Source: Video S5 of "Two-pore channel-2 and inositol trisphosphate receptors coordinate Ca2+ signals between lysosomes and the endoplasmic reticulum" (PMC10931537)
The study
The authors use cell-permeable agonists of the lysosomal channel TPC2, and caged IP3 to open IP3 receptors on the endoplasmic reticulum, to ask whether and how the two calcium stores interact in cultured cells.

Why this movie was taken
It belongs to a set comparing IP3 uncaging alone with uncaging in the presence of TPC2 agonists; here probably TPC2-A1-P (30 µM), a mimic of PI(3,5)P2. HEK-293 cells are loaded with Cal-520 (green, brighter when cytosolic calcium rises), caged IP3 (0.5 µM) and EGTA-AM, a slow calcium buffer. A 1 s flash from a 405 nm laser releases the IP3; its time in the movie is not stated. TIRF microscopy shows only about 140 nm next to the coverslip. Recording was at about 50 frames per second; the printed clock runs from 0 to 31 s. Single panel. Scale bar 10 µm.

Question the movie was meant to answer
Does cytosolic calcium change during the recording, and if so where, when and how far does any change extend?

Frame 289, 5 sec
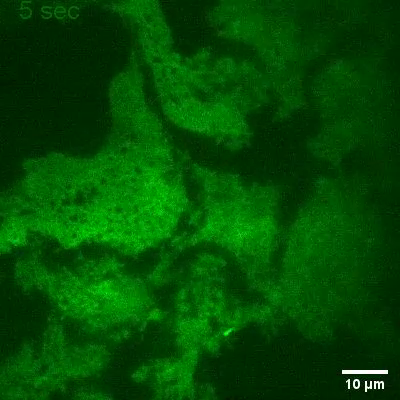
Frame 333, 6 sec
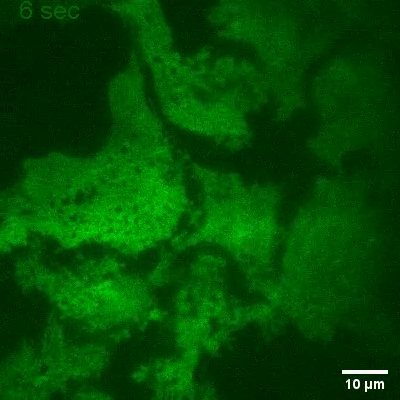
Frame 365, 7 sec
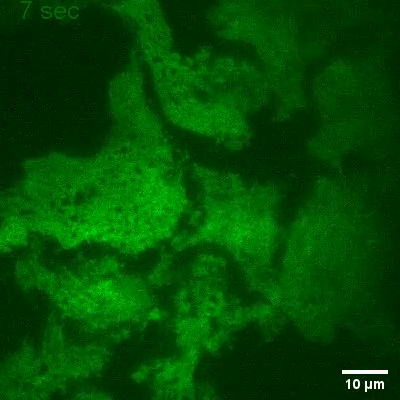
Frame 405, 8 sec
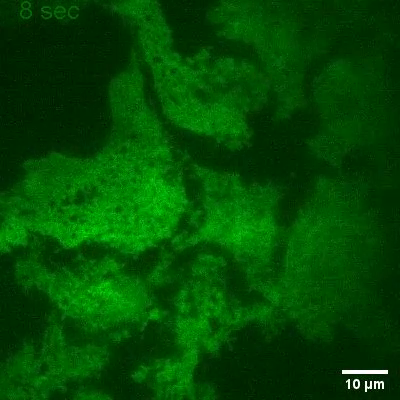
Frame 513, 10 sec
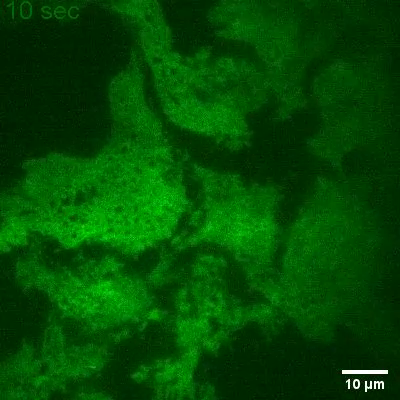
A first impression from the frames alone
A thin, slanted calcium streak lights repeatedly at one fixed place and does not invade the cell. Seen: a sharp streak, about 2.5 µm long and under 1 µm wide, flares at 5.8, 7.6 and 26.5 s. The sheets show it at frames 289 and 1326 in nearly the same position and slant. It is the sharpest event in the movie, and the cell body beside it does not brighten. Inference: calcium is probably confined in a thin process or membrane fold, and the geometry keeps it bright. The source could be ER inside the process, a lysosome, or calcium entry across the plasma membrane. Entry would need neither IP3 receptors nor TPC2, so this site may differ in mechanism from the round puffs. A refractile or tethered particle swinging into the TIRF layer is less likely but not excluded.

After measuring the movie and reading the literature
A calcium flash confined to a cell-edge strand
One strand-like spot at the edge of one cell flashed strongly three times after IP3 was released, with the signal running along the strand and barely into the cell; the paper had already circled this spot as an ordinary calcium puff.

Limits first. Nothing in these movies can name the calcium source: there is no membrane, ER or lysosome label, no calcium-free bath and no blocker, and only every third frame was available. The claim covers one site in one cell.

What is seen. At the free edge of the lower central cell a slanted strand about 2.2-2.8 um long and 0.9 um wide lights strongly at 5.76, 7.62 and 26.52 s (dF/F 1.94, 1.26, 1.67). These are 3 of 48 detected events, ranked 1st, 4th and 2nd by relative size. Two weaker events follow there, one of them without the streak shape. Position holds to about 0.1 um. The first reader was right, with one amendment: the neighbourhood does rise weakly, by about 0.1 dF/F.

Confinement. Across the strand, in 3 of 3 flares, the signal is within 0-5 grey levels of baseline 2 um into the cell; 7 of 7 round puffs measured keep 10-36. One flare still shows a small rise at 3 um. Along the strand the signal stops abruptly to the lower left and tails 4-6 um to the upper right. A narrow compartment would do this, but that compartment is inferred; the resting image shows only a dim fringed edge.

Cause, untested. A fixed, repeating site of variable amplitude resembles immobile puff sites in HEK cells. Against a standard puff, a residue of about 0.2 dF/F lasts 180 ms, beyond the fall times in Figure S4. A moving particle should not return to the same pixels and slant three times, though a second label would be needed to exclude it. The named buffer contains calcium, so entry is possible. One thin-process flash occurs in the IP3-receptor-knockout movie and three in Video S1 without uncaging. They show that process flashes can occur otherwise, not what drives this one.

Paper. Figure 4C shows this field, so the movie is Video S5. The site is circled in the 6-10 s and 26-30 s panels, matching two of the three large flares. The authors thus mark it as an elementary signal; they do not comment on its shape or place in the passages read.

Literature. Repeating filopodial transients isolated from the rest of the cell, driven by STIM1/TRPC1 entry, are known in growth cones (PMC3907062). Few searches were made for elongated puffs in HEK processes.

Verdict. Real, well observed and mostly ordinary: a puff-like event, probably shaped by thin-edge geometry, already circled in print. What remains is a caution that edge strands may add signals of other origin to puff counts.

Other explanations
1. Calcium entry across the plasma membrane in the strand (about 0.2). For: the HBS2 named for TIRF has 1.26 mM CaCl2 in its recipe; one process flash without IP3 receptors; filopodial entry is known in growth cones. Against: nothing here favours it over store release. Untested.
2. Lysosomal TPC2 release in the strand (about 0.1). For: TPC2-A1-P present; S1 and S2 flashes occur under TPC2 agonists. Against: P alone gives few events (Figs 3D, 4E). Untested, no label.
3. Particle or membrane fold swinging into the TIRF layer (about 0.1). For: sharp outline, brevity, a particle-like blink in S2 (frame 121). Against: same pixels and slant in 3 of 3 flares, tail along the edge, decay in place, weak rise of the neighbourhood. Not excluded without a second, calcium-independent label.
4. Codec or display artefact (<0.02). Odd colours at the peak, and possible clipping of peak height; but the event spans frames, recurs and is in the authors' figure. No duplicated frames.
The remaining probability is an unnamed source or mixture.

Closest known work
Nearest, PMC10931537 (source, opened in passages and figures): circles this same site as a puff; left over is only the description of its shape, confinement and place. PMC5702060 (opened in passages): caged-IP3 puffs in HEK-293 by TIRF come from immobile, repeating sites; same cell, stimulus and repetition; no streak shape found in the passages read. PMC3907062 (opened in passages): fast, localized, repeating filopodial Ca2+ entries independent of growth-cone signals, by STIM1/TRPC1 in Xenopus neurons; same confinement and repetition, different cell, stimulus and shown channel. PMC5686115 and PMC8302619 (opened in passages): immobile near-membrane, actin-tethered IP3 receptors make puffs; no process-confined event found. Abstract only: PMC7721441 (TrpML transients in fine astrocyte processes), PMC12446622 (TPC2-A1-N raises Ca2+ without TPCs, a caution for S1, S2).

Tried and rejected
Stage drift: rejected (0.1 px or less). Splice or duplicate frames: rejected. Streak as the source of the plotted Fig. 4C trace: rejected by spike times. Movie as S6: rejected by Fig. 4C. Not testable: flash dependence (2 s baseline), rise time (every third frame), calcium source (no labels or blockers). The thin-event filter recovers all three large flares but misses S2 frame 1198, so its nulls are not proof of absence.

